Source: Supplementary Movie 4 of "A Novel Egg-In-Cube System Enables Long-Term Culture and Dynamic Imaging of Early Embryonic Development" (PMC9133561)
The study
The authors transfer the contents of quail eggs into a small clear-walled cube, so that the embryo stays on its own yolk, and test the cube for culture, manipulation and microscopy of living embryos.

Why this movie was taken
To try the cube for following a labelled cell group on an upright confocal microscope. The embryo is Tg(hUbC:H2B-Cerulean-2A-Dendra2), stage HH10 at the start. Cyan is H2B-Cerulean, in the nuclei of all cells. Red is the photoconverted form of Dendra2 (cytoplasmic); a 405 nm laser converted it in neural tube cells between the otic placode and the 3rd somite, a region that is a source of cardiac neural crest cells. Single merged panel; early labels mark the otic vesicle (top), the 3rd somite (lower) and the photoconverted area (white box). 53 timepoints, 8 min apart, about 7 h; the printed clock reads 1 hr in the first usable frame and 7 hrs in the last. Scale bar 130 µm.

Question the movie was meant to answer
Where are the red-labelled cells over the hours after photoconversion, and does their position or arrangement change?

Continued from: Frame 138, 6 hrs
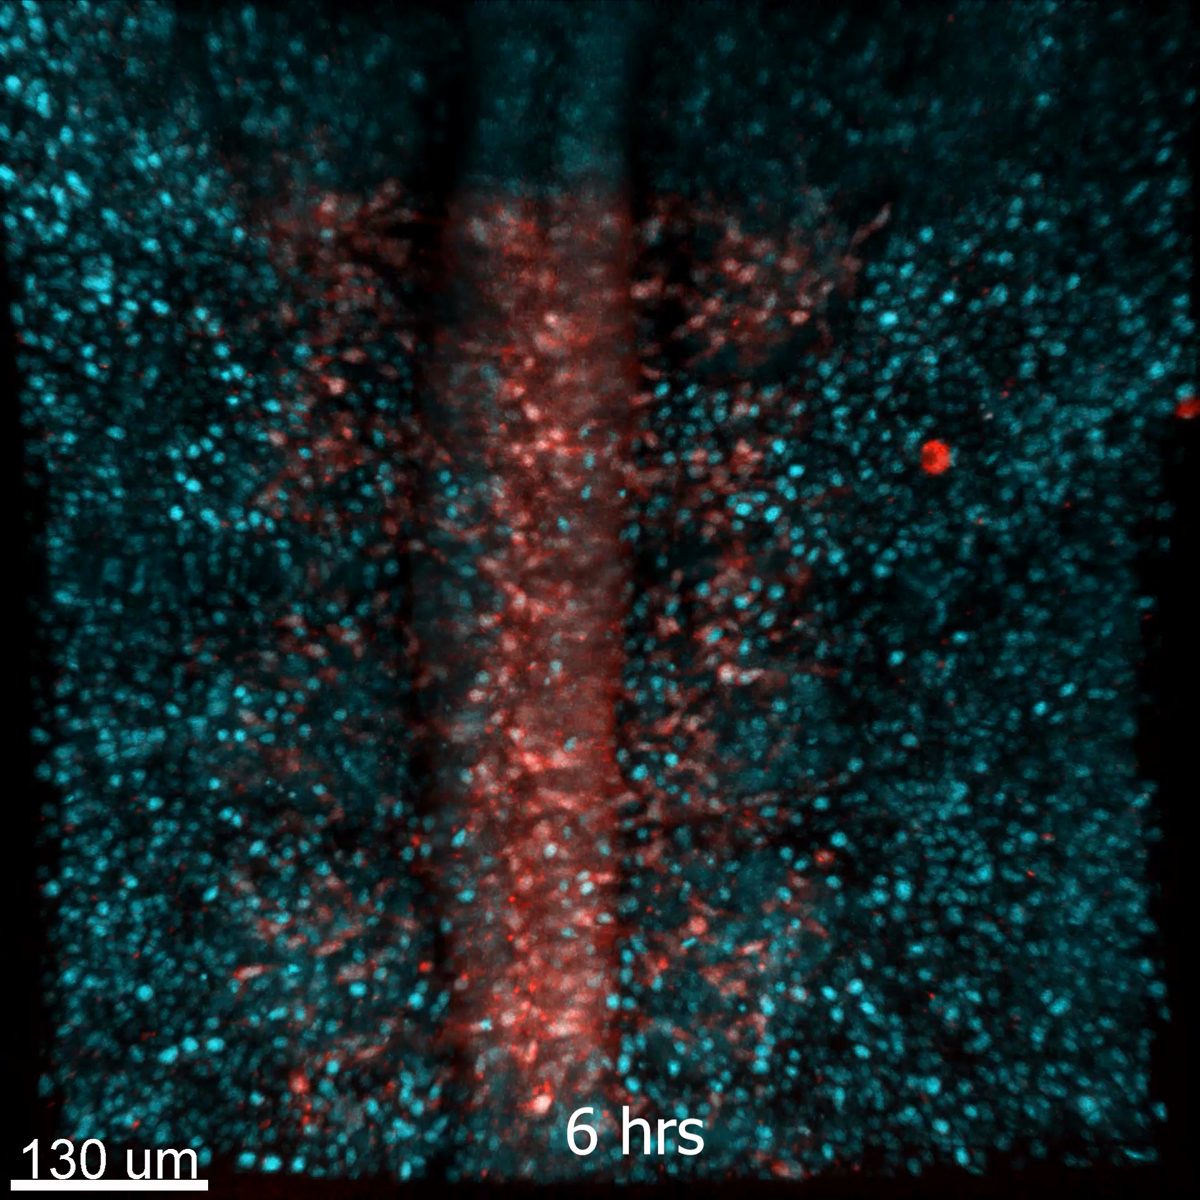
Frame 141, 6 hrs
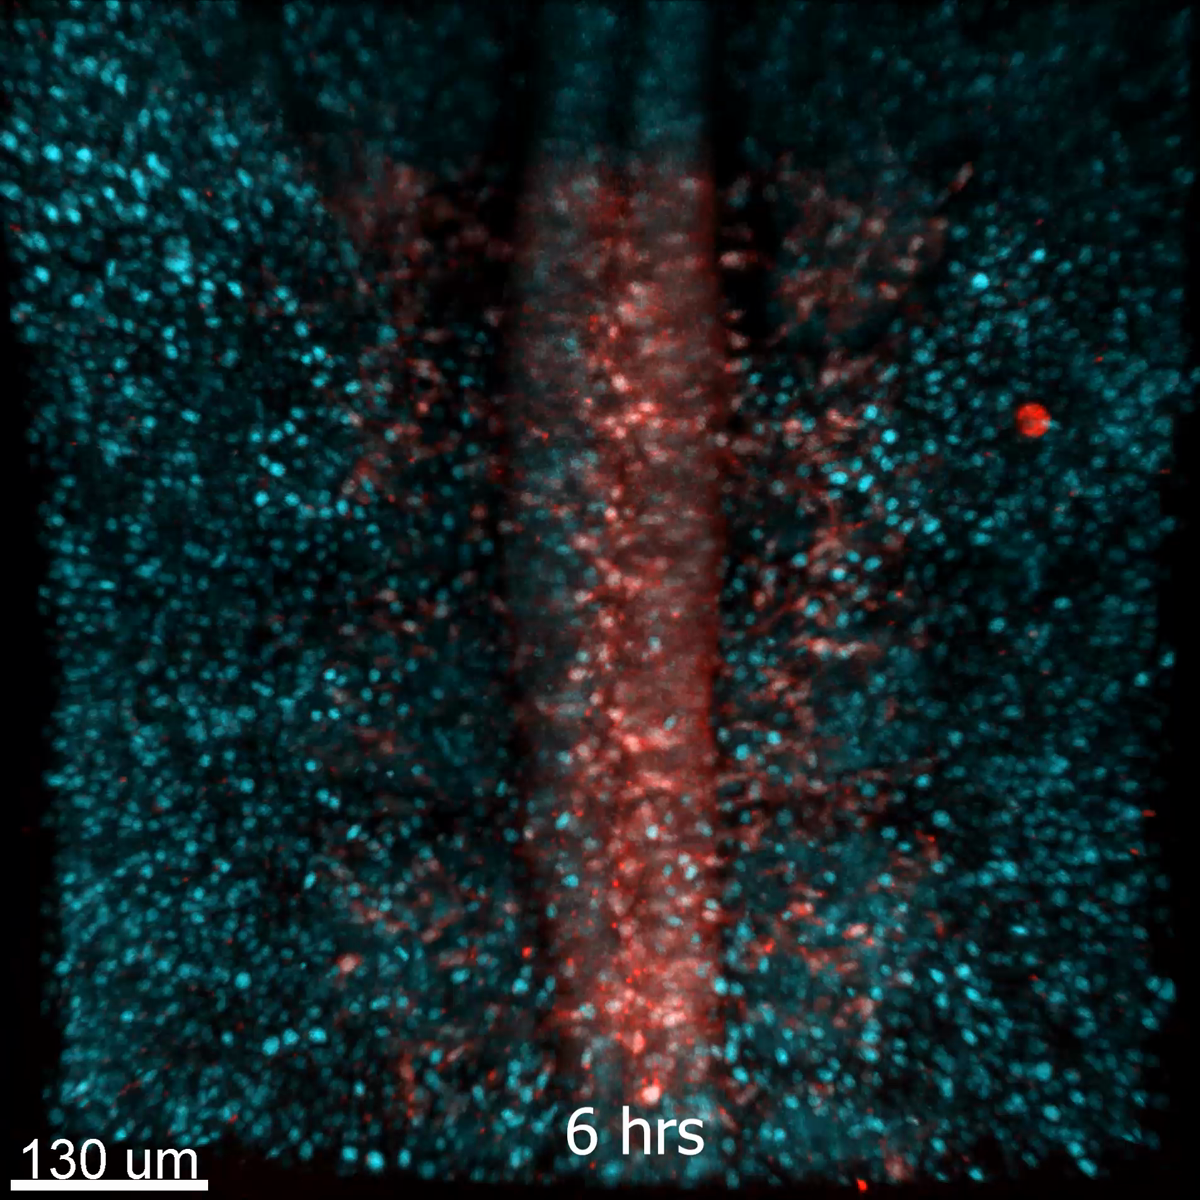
The rostral cardiac crest leaders made no resolvable advance, so the interval mainly shows how the cells are arranged. The embryo slid about 60 to 65 µm sideways between these two timepoints, with a slight tilt. The leading Dendra2-positive cell stayed near 170 µm from the tube and the round body near 205 to 210 µm; the opposite rostral front stayed near 120 µm. One timepoint is short for crest speeds, so this is not evidence of arrest.

The tilt exposes a midline seam between the two hindbrain walls, with the brightest labelled cells lining it and one wall weaker along its length. That favours uneven laser conversion. The midline cells are probably dorsal progenitors or crest yet to leave.

Caudally, a drawn-out labelled strand still crosses the dark cleft between two probable somites, reaching about 150 µm out. Crest cells or their processes may be following this gap. Nearby, a rounded labelled cell now looks irregular and spread, perhaps resuming crawling or recovering from division, although changed focus could look similar.

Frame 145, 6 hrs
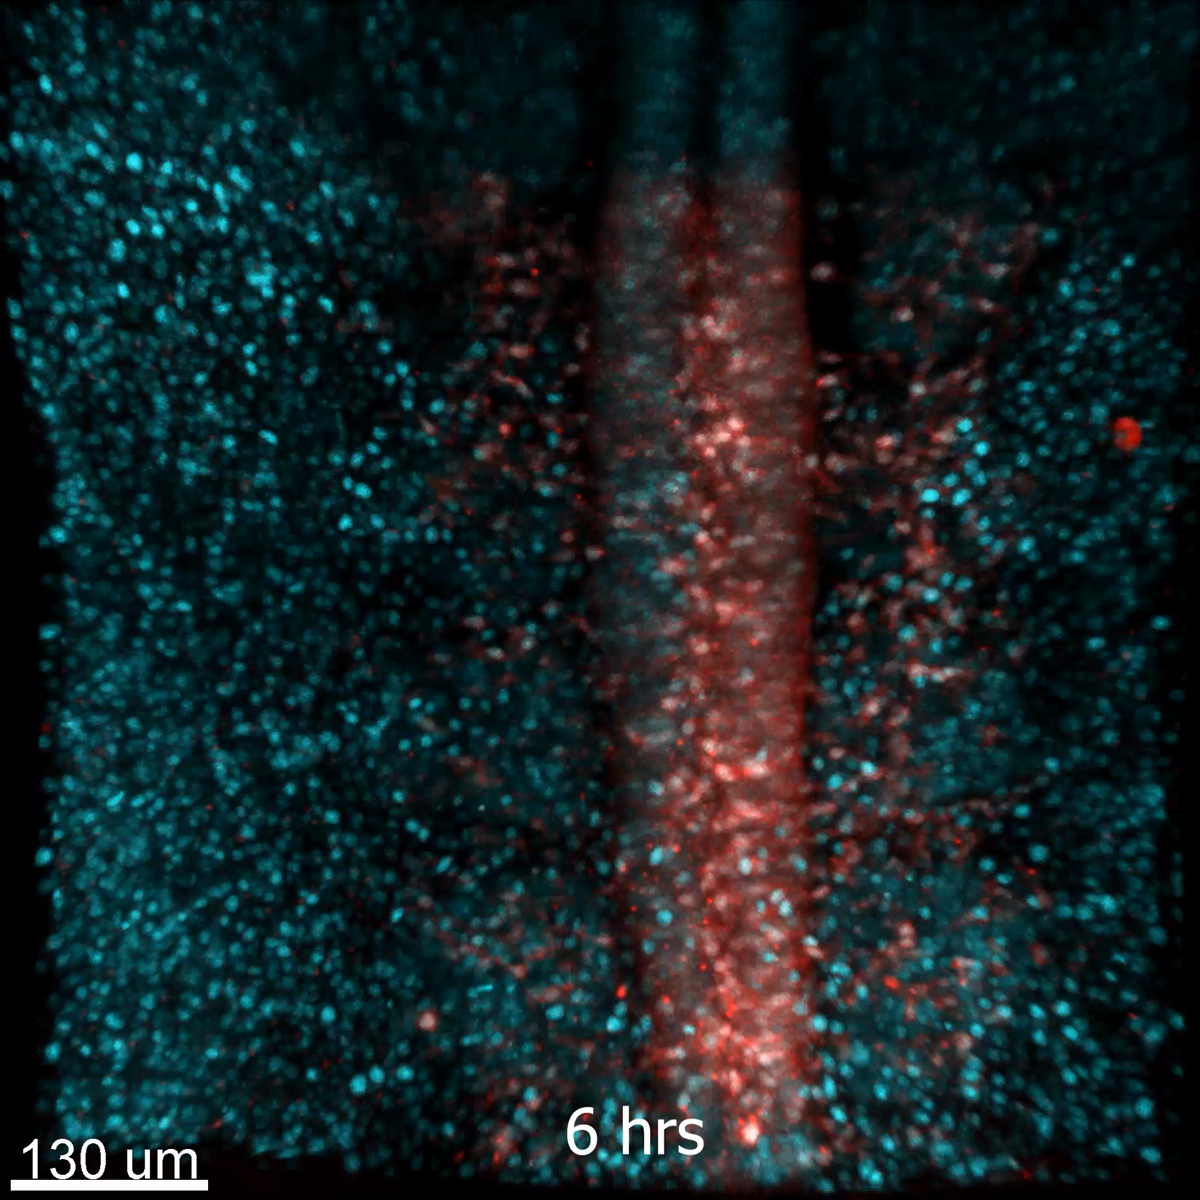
The crest cells made no resolvable net advance, while the view reached a slightly different depth in the hindbrain. Between these two timepoints the embryo drifted about 60 µm sideways and 10 to 25 µm caudally. The round body stayed about 210 µm from the tube, the opposite rostral front near 120 µm, and the strand in the caudal somitic cleft near 150 µm.

In that same step the rostral wedge dimmed and its drawn-out leading cell stopped being distinct. Losing it so abruptly suggests a focus change rather than retreat or death, though the cell could also have moved deeper.

The unconverted hindbrain just rostral to the label now shows two walls with a wider dark gap, probably lumen. Where the label begins, the midline carries Dendra2 but little H2B-Cerulean, perhaps a thin roof or cell processes with few nuclei. The bright transverse band kept its place within the tube, again as expected of resident neuroepithelium.

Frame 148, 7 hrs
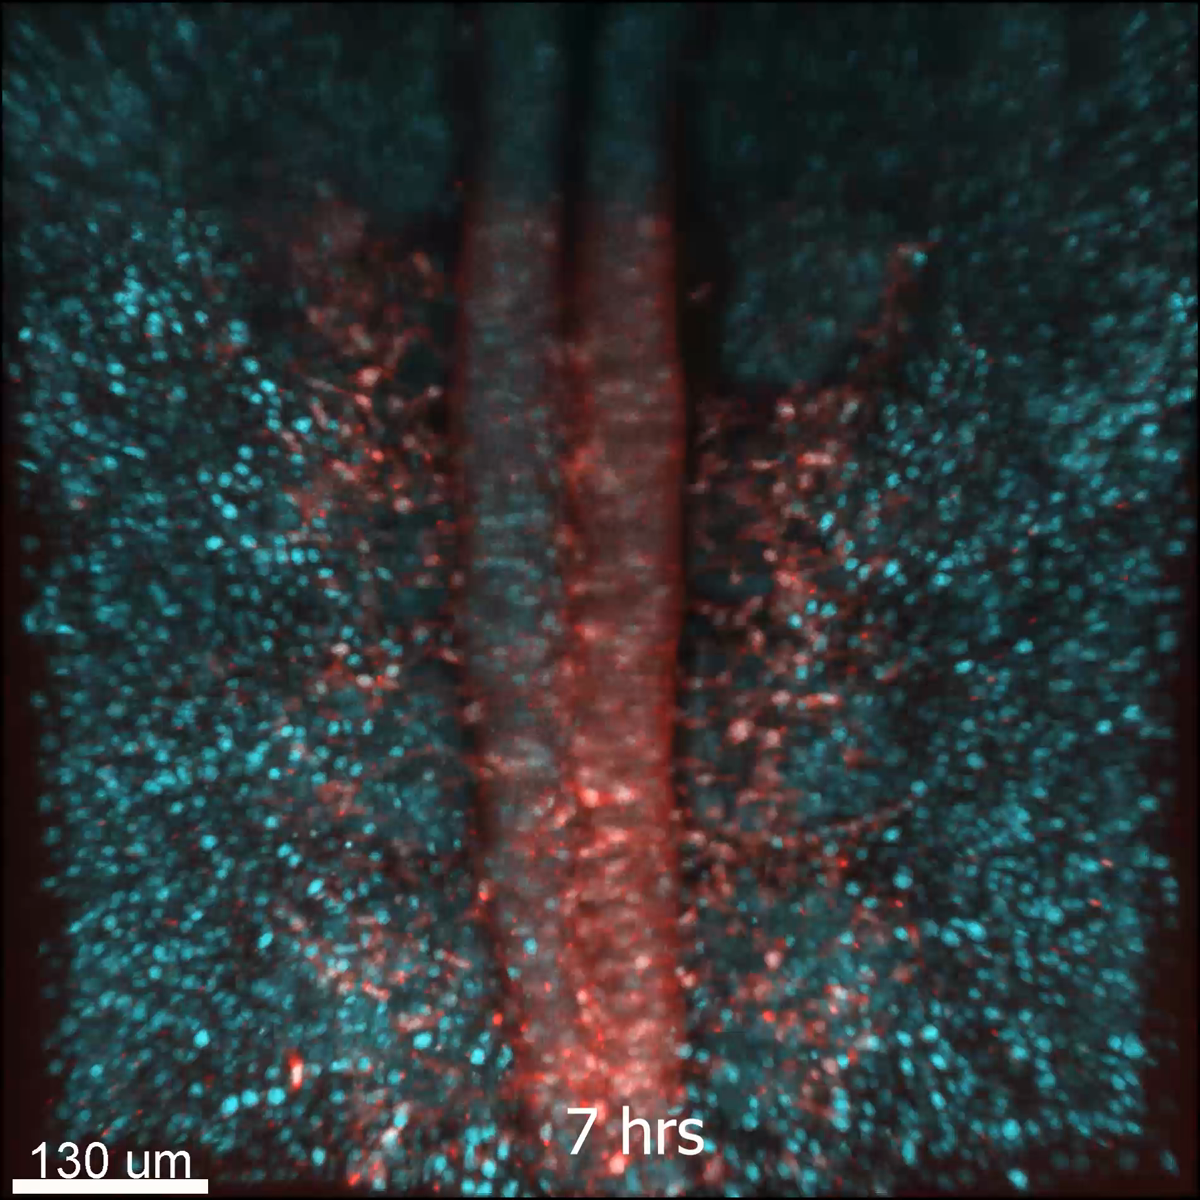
The cardiac crest cells made no resolvable net advance. Between these two timepoints the whole view shifted about 90 µm sideways, its scale and background level changed, and a deeper level apparently came into view, so the field was probably re-centred and refocused. The bright midline cells mostly disappear, the dark cleft between the hindbrain walls reaches farther caudally, and the round body is gone; loss at one step suggests a new depth, not emigration or death.

At this level the oval, largely unconverted structure, probably the otic vesicle, again stands clear beside the rostral tube. Labelled cells line its caudal and lateral edge, with the leading tip about 160 µm from the tube. In chick, hindbrain crest streams curl around the caudal margin of the otic vesicle (PMC2405773). The tip's return supports a focus change for its earlier dimming. Labelled cells seen over the oval before are absent now, so some probably lie dorsal to it.

Caudally, the strand beside the somite still reaches about 160 µm. At the 7 hr mark, crest-like cells occupy both flanks, while the label in both tube walls marks cells that remained neuroepithelial, so the population has dispersed rather than moved as a block.

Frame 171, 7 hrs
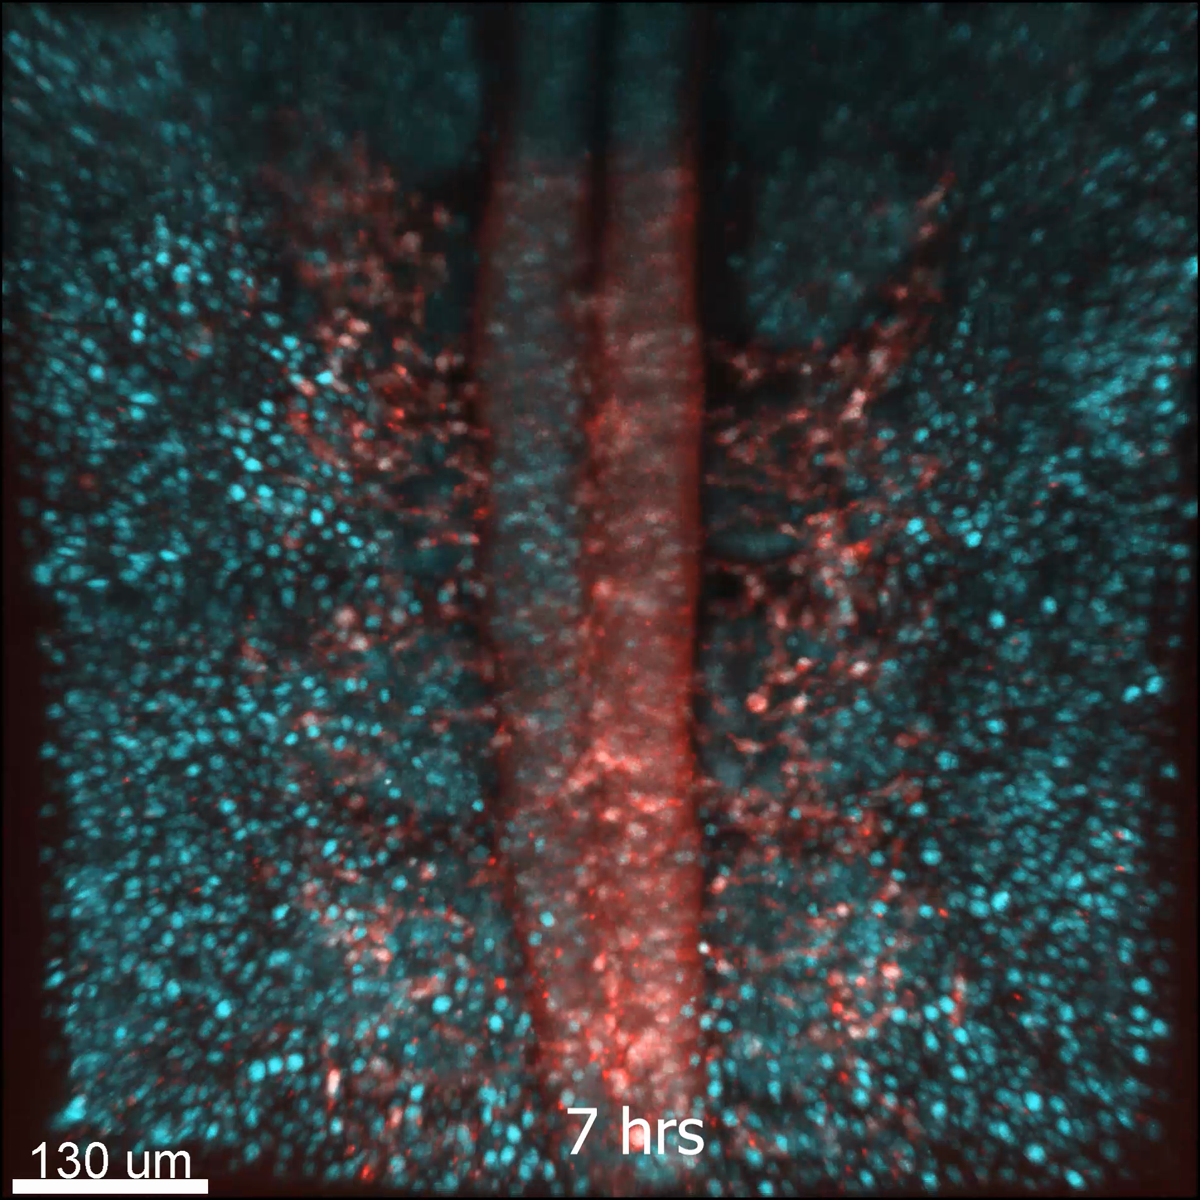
The rostral cardiac crest cells probably advanced slightly along the otic vesicle, and they now form a more continuous stream around its caudal and lateral edge. Their tip is still about 165 to 170 µm from the tube, but lies roughly 15 µm nearer the rostral limit of the label. Much of this came with the last abrupt change of view, so crawling cannot be separated from better visibility. Cells skirting an epithelial vesicle would fit a physical barrier, though guidance cues could do the same.

The imaged level became shallower and then deeper again. Midline cells, labelled cells over the vesicle and the lateral round body appeared in the shallower views and went together in the deeper one, supporting a dorsal position for these structures.

Caudally, the strand in the somitic cleft fragmented, and its visible reach fell from about 160 to 140 µm. Its outer part could have retracted, but much of it has probably left the imaged depth. Both tube walls remain labelled, so the resident neuroepithelium persists beside the dispersed crest.

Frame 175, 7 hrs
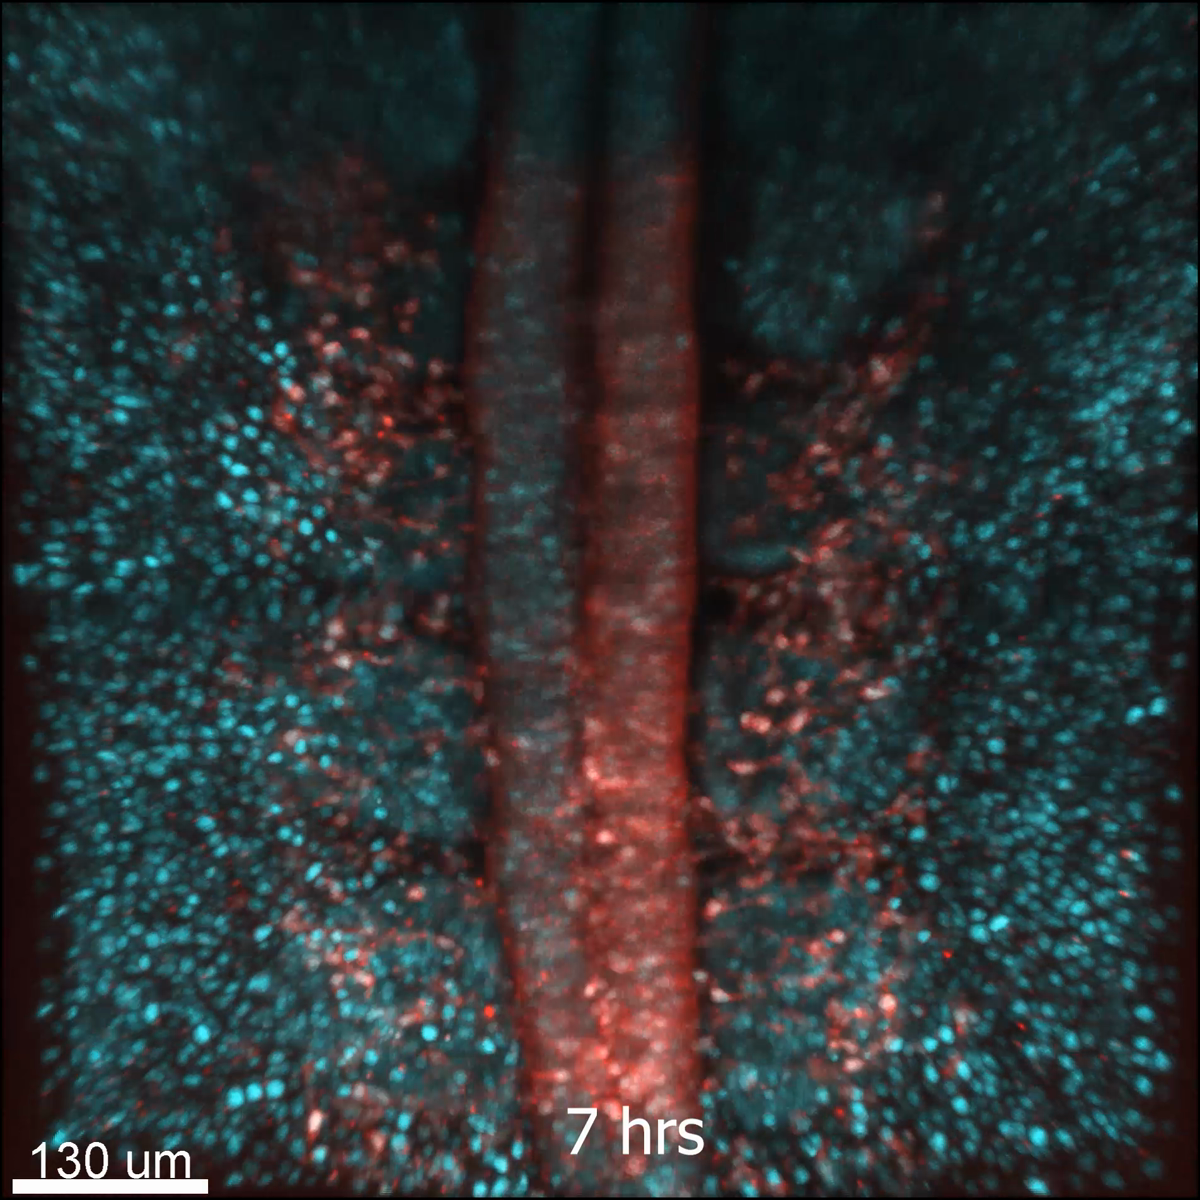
The crest cells made no resolvable net advance here. Between these two timepoints the view reached a deeper level, and caudal tissue shifted about 15 to 20 µm caudally. The midline Dendra2-positive cells vanish from the rostral half, and the dark gap between the tube walls extends caudally. The stream along the probable otic vesicle dims, with its tip about 160 µm from the tube, so its loss of reach is probably depth rather than retreat.

Many labelled cells remain visible in both flanks, so the dispersed crest probably occupies some thickness of tissue. With fewer surface nuclei covering them, the probable somites appear as dim blocks. Many labelled cells lie along their lateral edges and fill the cleft between them, but others still overlie a block in projection, especially on the round-body side. Epithelial somites may obstruct entry and leave crest to pass over or between them, although cues could also steer the cells.

The bright transverse band faded with the midline cells, so it is probably dorsal and weaker evidence for resident wall cells than I suggested. Both walls still carry label, which shows that many converted cells stayed.

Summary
Cardiac neural crest cells left the dorsal hindbrain of this embryo as individuals or loose groups, while many neighbours stayed in the neuroepithelium. At 1 hr, photoconverted Dendra2 marked one compact tube segment, about 100 by 570 µm. By 2 hrs, fine streaks fringed its margins, though tilt or focus could have exposed them. Around 3 hrs, drawn-out labelled cells flanked the rostral tube, up to about 60–70 µm out, and on one side a few already lay 50–60 µm out beside the caudal somite. By 4 hrs, cells had spread about 110 and 75 µm rostrally on the two sides, a little of it through a slight roll, and 90–100 µm caudally on one side, so exit followed no simple rostral-to-caudal order. By 5 hrs it spanned the visible length of the segment. From 6 to 7 hrs, the leaders lay about 150–170 µm out; late net advance was small or unresolved, and much of the apparent filling-in behind them came with changes of imaged depth.

Crest cells elsewhere lose epithelial adhesion and crawl through matrix beneath the ectoderm; this movie shows their spread, not that machinery. Embryo drift, re-centring of the field and changing depth explain the abrupt shifts.

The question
The labelled cells began as a compact neural tube segment and ended as two populations: cells remaining in both tube walls, and dispersed crest-like cells in both flanks. Their position and arrangement therefore clearly changed. The 1 hr frame shows the compact start, 3 hrs the first convincing exit, and 6 and 7 hrs the wide bilateral spread with the labelled tube still present. Position measured relative to the tube excludes simple drift.

The movie answers the question clearly for dispersal, but only partly for routes, speeds and numbers, because depth changed and individual cells were not tracked. It does not show cells reaching the heart, and crest identity rests on origin and behaviour.

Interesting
Rostral crest cells skirt the caudal and lateral edge of an oval structure, probably the otic vesicle, at deeper levels (7 hrs), and overlie it in shallower ones (5–6 hrs). In chick, hindbrain crest curls around the vesicle's caudal margin beneath the ectoderm, between ephrin-B1 territories (PMC2405773), so the vesicle may be a barrier or cues may confine the stream. I am moderately sure of the arrangement, but not the cause. Ablating or displacing the vesicle, with full-depth imaging, would test this.

Caudal crest cells fill clefts and line the lateral edges of probable somites at the deepest level (6–7 hrs), though others overlie the blocks. Epithelial somites may block entry, or cues may steer cells around them; ephrin-B1 in caudal somite halves (PMC2405773) is one candidate. My confidence is modest, since depth affects what is visible. Optical sections with somite, laminin and crest markers would help, followed by somite removal.

Crest cells occupy both flanks although one tube wall is much more weakly labelled (7 hrs). They may come mainly from the dorsal midline, perhaps with some crossing it. Unequal labelling is clear; crossing is speculative, because weaker conversion could still mark both sides. Converting a few cells on one side and tracking them would test it.

